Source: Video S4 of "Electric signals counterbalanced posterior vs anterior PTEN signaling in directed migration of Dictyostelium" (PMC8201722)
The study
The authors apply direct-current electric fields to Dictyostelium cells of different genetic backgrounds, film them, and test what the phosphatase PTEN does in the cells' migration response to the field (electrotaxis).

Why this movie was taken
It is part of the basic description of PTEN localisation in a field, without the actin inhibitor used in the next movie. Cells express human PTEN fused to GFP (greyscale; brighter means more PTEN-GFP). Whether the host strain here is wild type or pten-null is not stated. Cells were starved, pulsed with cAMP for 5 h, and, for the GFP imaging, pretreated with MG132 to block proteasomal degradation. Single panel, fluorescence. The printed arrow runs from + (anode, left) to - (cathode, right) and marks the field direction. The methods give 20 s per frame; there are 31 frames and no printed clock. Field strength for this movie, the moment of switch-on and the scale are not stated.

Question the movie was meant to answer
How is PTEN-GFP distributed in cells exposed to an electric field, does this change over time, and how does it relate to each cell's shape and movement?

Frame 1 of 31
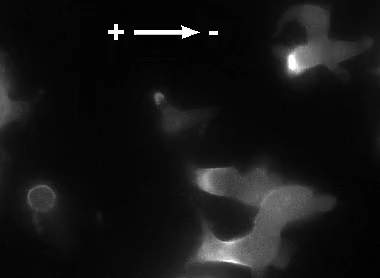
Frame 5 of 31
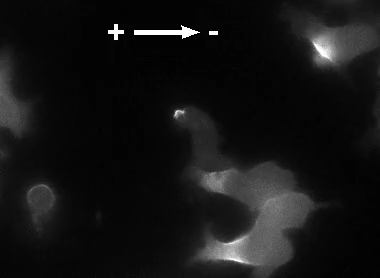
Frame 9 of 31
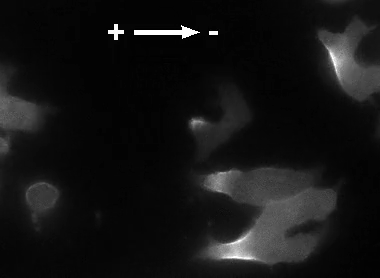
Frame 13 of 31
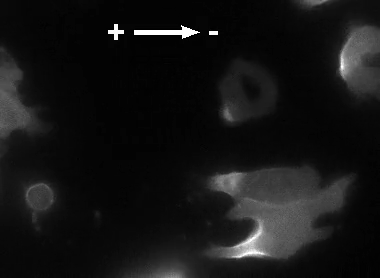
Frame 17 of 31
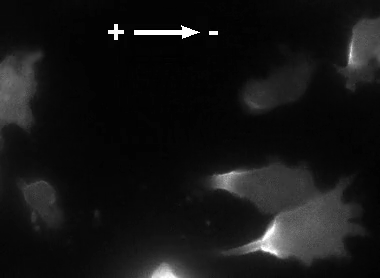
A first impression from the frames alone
Fronts repeatedly go to another cell's PTEN-rich rear and usually withdraw, as if streaming competes with the field. Seen: the small central cell turns across the field and reaches the neighbour's PTEN-rich tail (frames 3-5), then withdraws. The large cell sends an anode-ward lobe along the neighbour's underside toward the same tail, stops short and withdraws (11-15). The small cell later sends branches toward the upper cell's rear region (16, 22-28). The neighbour sends a thin process to the large cell's rear (31). Known: starved, pulsed Dictyostelium relays cAMP and streams head to tail. Inference: these excursions away from the field axis may be chemotactic, so PTEN-rich rears could mark local attractant sources that compete with the field. The notes weakened this idea after one event, but the pattern recurs. With few crowded cells, chance remains possible.

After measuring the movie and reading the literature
Cell arms meet neighbours, but not preferentially rears
In an electric field, one small amoeba twice stretches an arm to or near a neighbour's tail, but its 28 counted arms do so no more often than chance, so the film does not show cells being drawn to each other's rears.

Against the claim first: tests that would establish attraction to rears (blocked cAMP relay, or a cAMP reporter) cannot be run on these files, and the test that can be run came out negative. Of 28 protrusions of the small cell, 3 end within 30 px of a rear, against 3.65 when its own protrusions are shuffled between frames (P = 0.77; no excess at 45 or 60 px either).

Of the five listed encounters, two are real front-to-rear meetings. In frames 3-5 the small cell bends off the field axis and touches the neighbour's PTEN-bright tail; in frame 16 a thin process meets, or nearly meets, a tail spike of the upper cell. The first arm does not stop there: at frame 6 it runs past the tail toward the anode. The large cell's lobe slides along a flank, the late contact is with a horn no brighter than its cell while the sister arm goes to empty space, and the last process cannot be assigned. Other arms reached for nothing, or crossed a neighbour's front.

Protrusions follow the field (mean cosine 0.53) rather than the nearest rear (0.11; mirrored rear 0.31; p = 0.36). S7 (79 events, p = 0.84) and S6 (115 events, p = 0.92; a check, after cleaning a caption fragment) agree. Withdrawal is seen without contact too, though rates were not compared.

An ordinary account suffices. Fig. 2 labels this field 120 s and 240 s, which puts frames 3-5 near 160-200 s, when wild-type directedness is still rising in Fig. 4b (there at 10 V/cm, strength here unknown). Wild-type cells make about half of their pseudopods more than 30 degrees off the field (Fig. 6), and starved cells lose about 40% of theirs.

Against my reading: the early turn is well aimed (cosine 0.53 to the rear, mirror -0.32, five events), the cell is more off-axis than the paper's wild type (18 of 28 at 30-90 degrees against 30%; definitions differ), and the count would usually miss redirection of a quarter of the arms. In S6 a thread joins two cells and the follower points within 6.5 degrees of the leader, against 20 from the field; but it is one pair nearly along the field with no correlation over time.

The paper does not analyse neighbours. It used caffeine and perfusion in control experiments; whether here is not stated. Tail following on contact is known without a field. Seen: contacts by one cell. Untested: their cause.

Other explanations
(A) cAMP from rears competes with the field, about 0.12. For: starved pulsed cells; rear cAMP release and streaming are known (PMC9344532); f2-5 direction. Against: null tip counts and null direction in three movies; overshoot at f6; -0.47 in f6-15. The decisive tests (relay blocked by caffeine, ACA-null, fast perfusion, cAMP reporter) cannot be run on these files.

(B) Contact following or guidance along fibres/threads, about 0.10. For: f16 spike meeting; in S6 a thread already joins two cells at the first frame, and the rear cell's front points within a median 6.5 deg of the leader's nearest edge against 20 deg from the field, 27 samples. Against: one pair, correlation over time r = 0.06, leader nearly along the field, last five samples lost to merging, and no following after contacts in the main movie.

(C) Contact inhibition, about 0.03: free arms withdraw as well, and the f6 arm continued after contact. Withdrawal rates with and without contact were not counted.

(D) Halo or segmentation artefact: rejected by eye for f3-8; possible for ownership at f31 and for the late masks.

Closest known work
Nearest for the contacts: PMC7213982 (opened, passages): contact following locomotion; two colliding Dictyostelium cells either follow or do not; TgrB1-dependent. Same: front meets tail, variable outcome. Differs: no field.
Nearest for the explanation: PMC2668753 (opened, passages): splitting, de novo and lost pseudopods in 5 h-starved cells. Same behaviour; differs: no field or neighbours.
PMC9344532 (opened, passages): cAMP release from the rear and streaming; no field.
PMC3642071 (opened, passages): signal relay within an imposed cAMP gradient; chemical, not electric.
PMC7500600 (opened, passages): flow used in electrotaxis to remove cooperative cAMP signalling; contacts not scored in passages read.
PMC6679393 (opened; keywords gave nothing on streaming or caffeine).
PMC8307614 (abstract only): endogenous collectivity resists electrotaxis in mouse skin layers.
Left as new: nothing demonstrated; only the untested possibility that local cell guidance briefly overrides electrotaxis.

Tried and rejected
Rear, mirrored rear, nearest edge and field compared: rear no better than chance. Randomised-frame tip distance: no excess at 30, 45 or 60 px. Period split: positive early and late, negative between; made after seeing the data, so not used as proof. S6 first count was contaminated by a fragment of the caption; rerun clean, still null. S6 and S7 counts pool all cells, rounded ones included, and take the brightest point as rear. S6 tip angle: suggestive, collinear with the field. First masks leaked into halos and were cut by hand. Neighbour and large cell not counted: their shared border could not be segmented reliably.

